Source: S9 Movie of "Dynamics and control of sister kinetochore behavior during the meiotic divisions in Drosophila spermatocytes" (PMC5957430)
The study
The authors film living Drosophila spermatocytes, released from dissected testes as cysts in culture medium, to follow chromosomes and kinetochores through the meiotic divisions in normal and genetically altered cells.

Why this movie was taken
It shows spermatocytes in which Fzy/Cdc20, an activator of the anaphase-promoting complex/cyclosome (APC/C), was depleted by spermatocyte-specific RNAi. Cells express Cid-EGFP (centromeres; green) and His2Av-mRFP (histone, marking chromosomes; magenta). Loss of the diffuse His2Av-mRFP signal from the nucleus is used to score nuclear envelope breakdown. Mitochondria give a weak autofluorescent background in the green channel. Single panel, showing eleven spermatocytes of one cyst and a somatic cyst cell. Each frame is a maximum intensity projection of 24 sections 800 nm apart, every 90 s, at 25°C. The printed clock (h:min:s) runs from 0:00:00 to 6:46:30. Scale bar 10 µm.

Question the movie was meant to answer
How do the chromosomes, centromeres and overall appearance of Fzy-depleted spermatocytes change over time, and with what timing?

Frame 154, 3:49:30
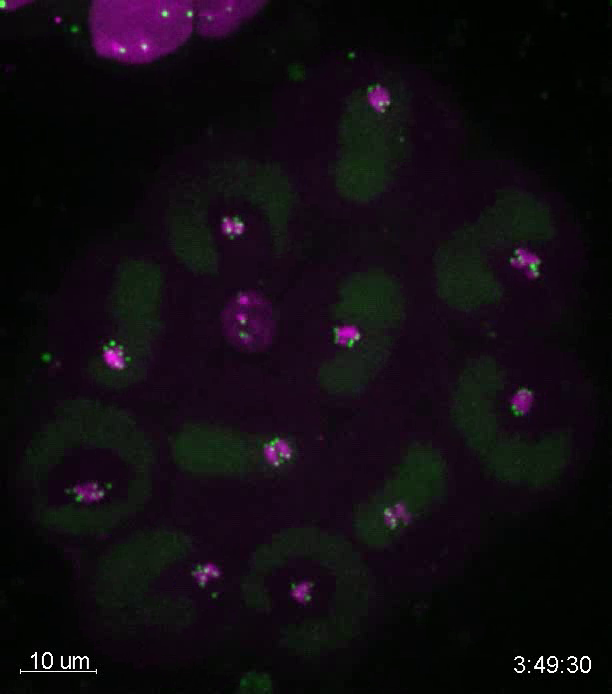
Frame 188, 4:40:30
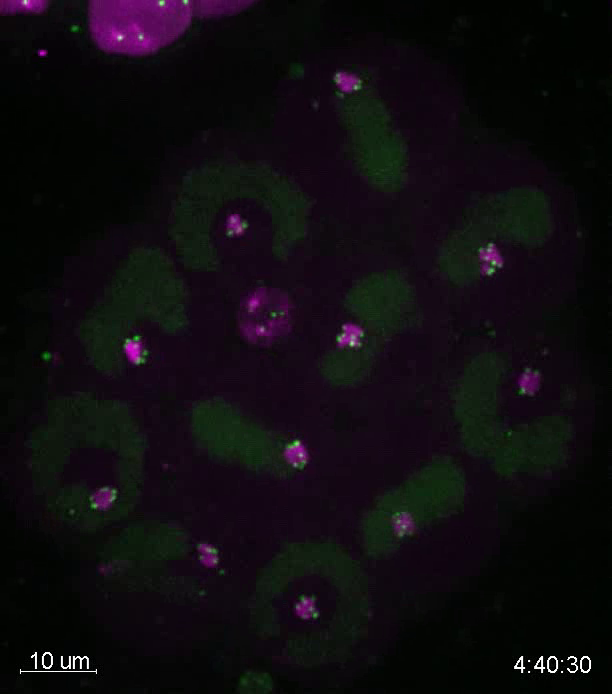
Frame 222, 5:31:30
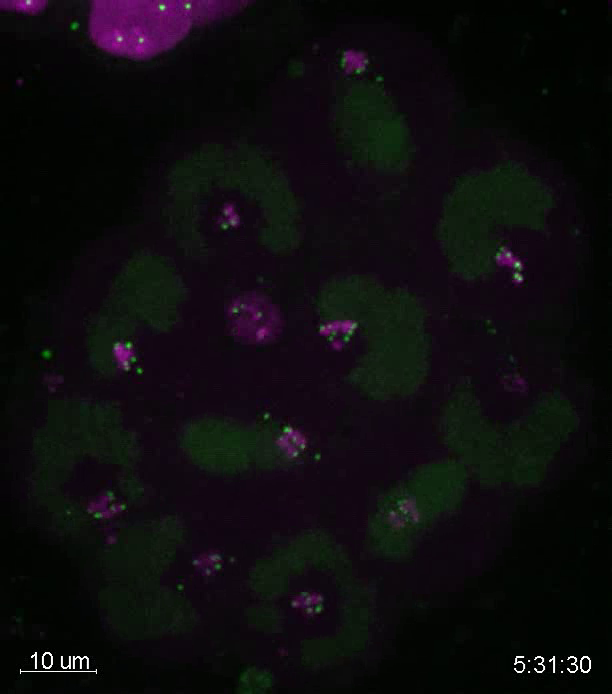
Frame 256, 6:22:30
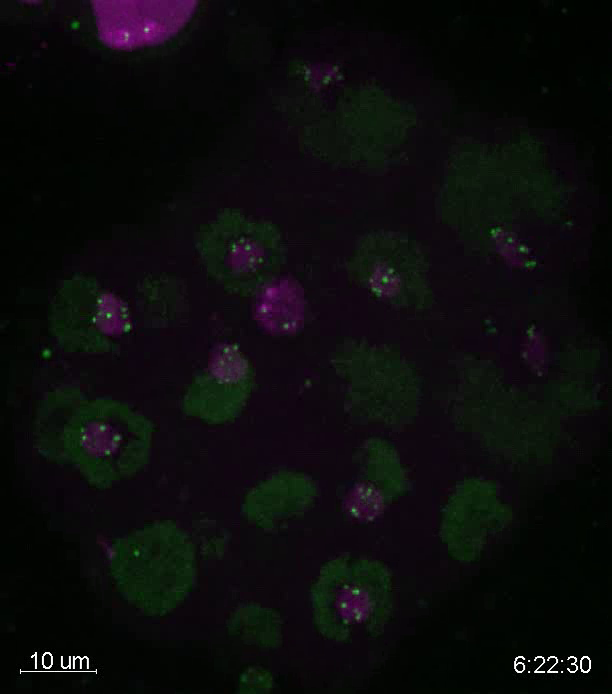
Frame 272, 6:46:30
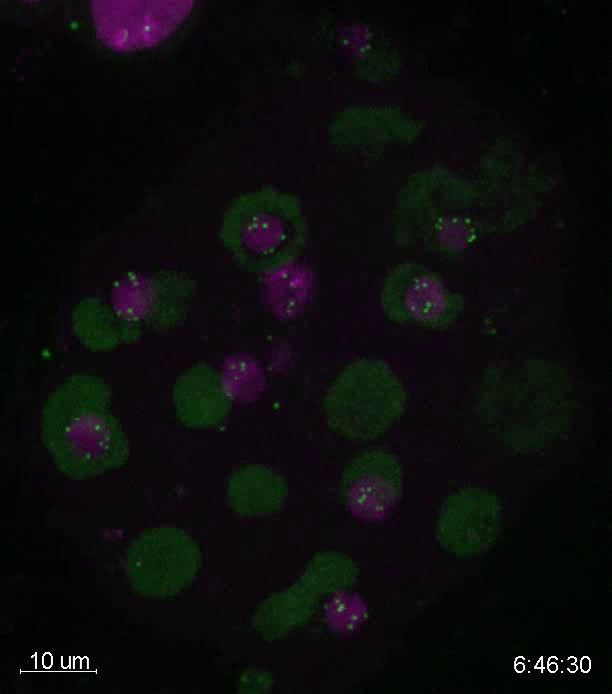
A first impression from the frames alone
Mitochondria divide and round into nebenkern-like bodies while the chromosomes stay as one unsegregated set. Seen: after more than five hours of arrest the chromatin softens, the central-lower mitochondrial mass pinches in two at about frames 239-242, and by frame 272 there are many smooth, round mitochondrial bodies. Several have no visible chromatin, while others sit beside or around one rounded histone-positive body. Known: Fzy loss should block separase activation and cyclin B destruction, and normal spermatids pair one nucleus with one nebenkern. Inference: the cytoplasmic exit and early spermatid programme may run without homolog separation, through slippage or residual APC/C activity. Deterioration is not excluded.

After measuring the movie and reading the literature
Cells split mitochondria but not their chromosomes
In one cyst of fly sperm-forming cells lacking Fzy/Cdc20, at least 6 of 11 cells left a five-hour meiotic block by splitting their mitochondria in two while the bulk of the chromosomes stayed together on one side; whether they then became early sperm cells is untested.

Four tests that the strong claim needs could not be passed here. There is no membrane marker, and a search for furrows in the histone haze found none readable. The film stops about 46 minutes after the first split, before a second division would be due. No spermatid marker or cyclin reporter is present. Only one Fzy-depleted cyst is available.

What is seen is still clear. Fzy/Cdc20 activates the APC/C, so cells without it stall in metaphase I. After more than five hours, at least 6 of 11 cells split their mitochondria in two while the bulk of the chromatin stayed on one side. Two splits are tracked from a single object: the central-lower cell at frame 241 and the central cell at 250. Four are read by eye. One more is starting, two are unclear, and two lose their chromatin from view. A few centromere dots stray, so 'one set' means the bulk.

Chromatin rounds and swells in three measured cells, to about 940-1030 pixels, but not in the top and right cells. Exit came 328-352 minutes after each cell's nuclear envelope breakdown, roughly in entry order (rho 0.88, n=6). Such order argues against simple death, although declining histone signal leaves some room for it.

Rounding of a chromatin-free half is visible in three of six cells and cleanly measured in one: circularity 0.52 to 0.88. Against lasting separation, the bottom cell shows one elongated body at the end, and the left-upper cell's free part touches its nucleus again.

Is it a spermatid programme? In wild type, mitochondria become dim and loose after meiosis I and compact after meiosis II. Here they compact and brighten after exit, 15.7 to 21.6. But they were already at 21.2 during arrest, so this is mostly recovery, and the wild-type rise after meiosis II is small. Ordinary interkinesis after a long arrest fits as well. I hold the spermatid reading at about one in three.

The paper reports the arrest, its duration (Fig 7E) and 'an abnormal M I exit', without, in the passages read, saying what was abnormal. It uses gaps in mitochondrial autofluorescence to score constriction, which supports partition. The nearest opened paper shows that spermatocytes without separase divide into nucleate and anucleate cells in some cases. What is left as new is that case after Fzy loss, delayed and roughly timed. Residual Fzy, Fzr/Cdh1 and slow cyclin loss are untested. A membrane marker, a cyclin B reporter and longer films would decide.

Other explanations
1. Deterioration in culture, about 0.15 as main cause. For: 6-7 h of imaging, histone contrast falls before exit (B 70 to 21), stray Cid dots, and A, E and F show no re-concentration of histone. Against: split times follow entry order (n=6), chromatin re-concentrates in B and D (B 21 to 36, D 26 to 34) and rounds, with one cyst cell still present.
2. Other cells drifting into depth: below 0.1 for G and D, whose halves come from one tracked object; about 0.15 for the by-eye cells; about 0.4 for J and F, where chromatin leaves the projection.
3. Mitochondria divide or fragment without a complete furrow: about 0.35. No membrane marker; K and C touch again. Against: stable paired bodies in G and D.
4. Ordinary interkinesis with mitochondria kept compact by long arrest: about 0.5. For: brightness returns only to its arrest level, and the film stops before meiosis II would be due. Against: control interkinesis mitochondria are loose and dim.
5. Mechanisms (incomplete RNAi, Fzr/Cdh1, slow cyclin loss): not separable here.

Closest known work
Nearest: PMC4847790 (opened), same laboratory: separase depletion in Drosophila spermatocytes blocks homolog separation, yet cytokinesis occurs, giving a nucleate plus an anucleate cell in some cases. Left as new: the same kind of partition after loss of Fzy, delayed by a five-hour arrest, with exit in entry order. Differs: there no long arrest, chromatin is sometimes cut, and meiosis II follows; here meiosis II is not reached within the film.
PMC7660922 (passages opened): CycB3-depleted D-Mel cells undergo cytokinesis without anaphase, with incomplete CycB loss; cultured mitotic cells.
PMC10109492 (passages opened): meiotic cells escape prolonged checkpoint arrest by silencing and slippage; different organism and cause.
PMC3305350, PMC4181656, PMC5364652: abstracts only. Spermatid differentiation without division in twine mutants is a lead from memory, not opened.

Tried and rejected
Furrow search in stretched His2Av haze: no readable furrow. Per-frame mitochondrial object counts: 14-20, uninformative. Nucleus counts by threshold: unreliable. Area-based NEBD: failed through chromatin halos, replaced by intensity. Chromatin tracking lost G; Cid dot counts of about 4-7 are too unstable to prove a full set. Rounding of H after 263 and of D: tracker jumped or merged, withdrawn. Brightness as a spermatid marker: weakened, because the arrest level was as high. Colcemid movie ends too early.

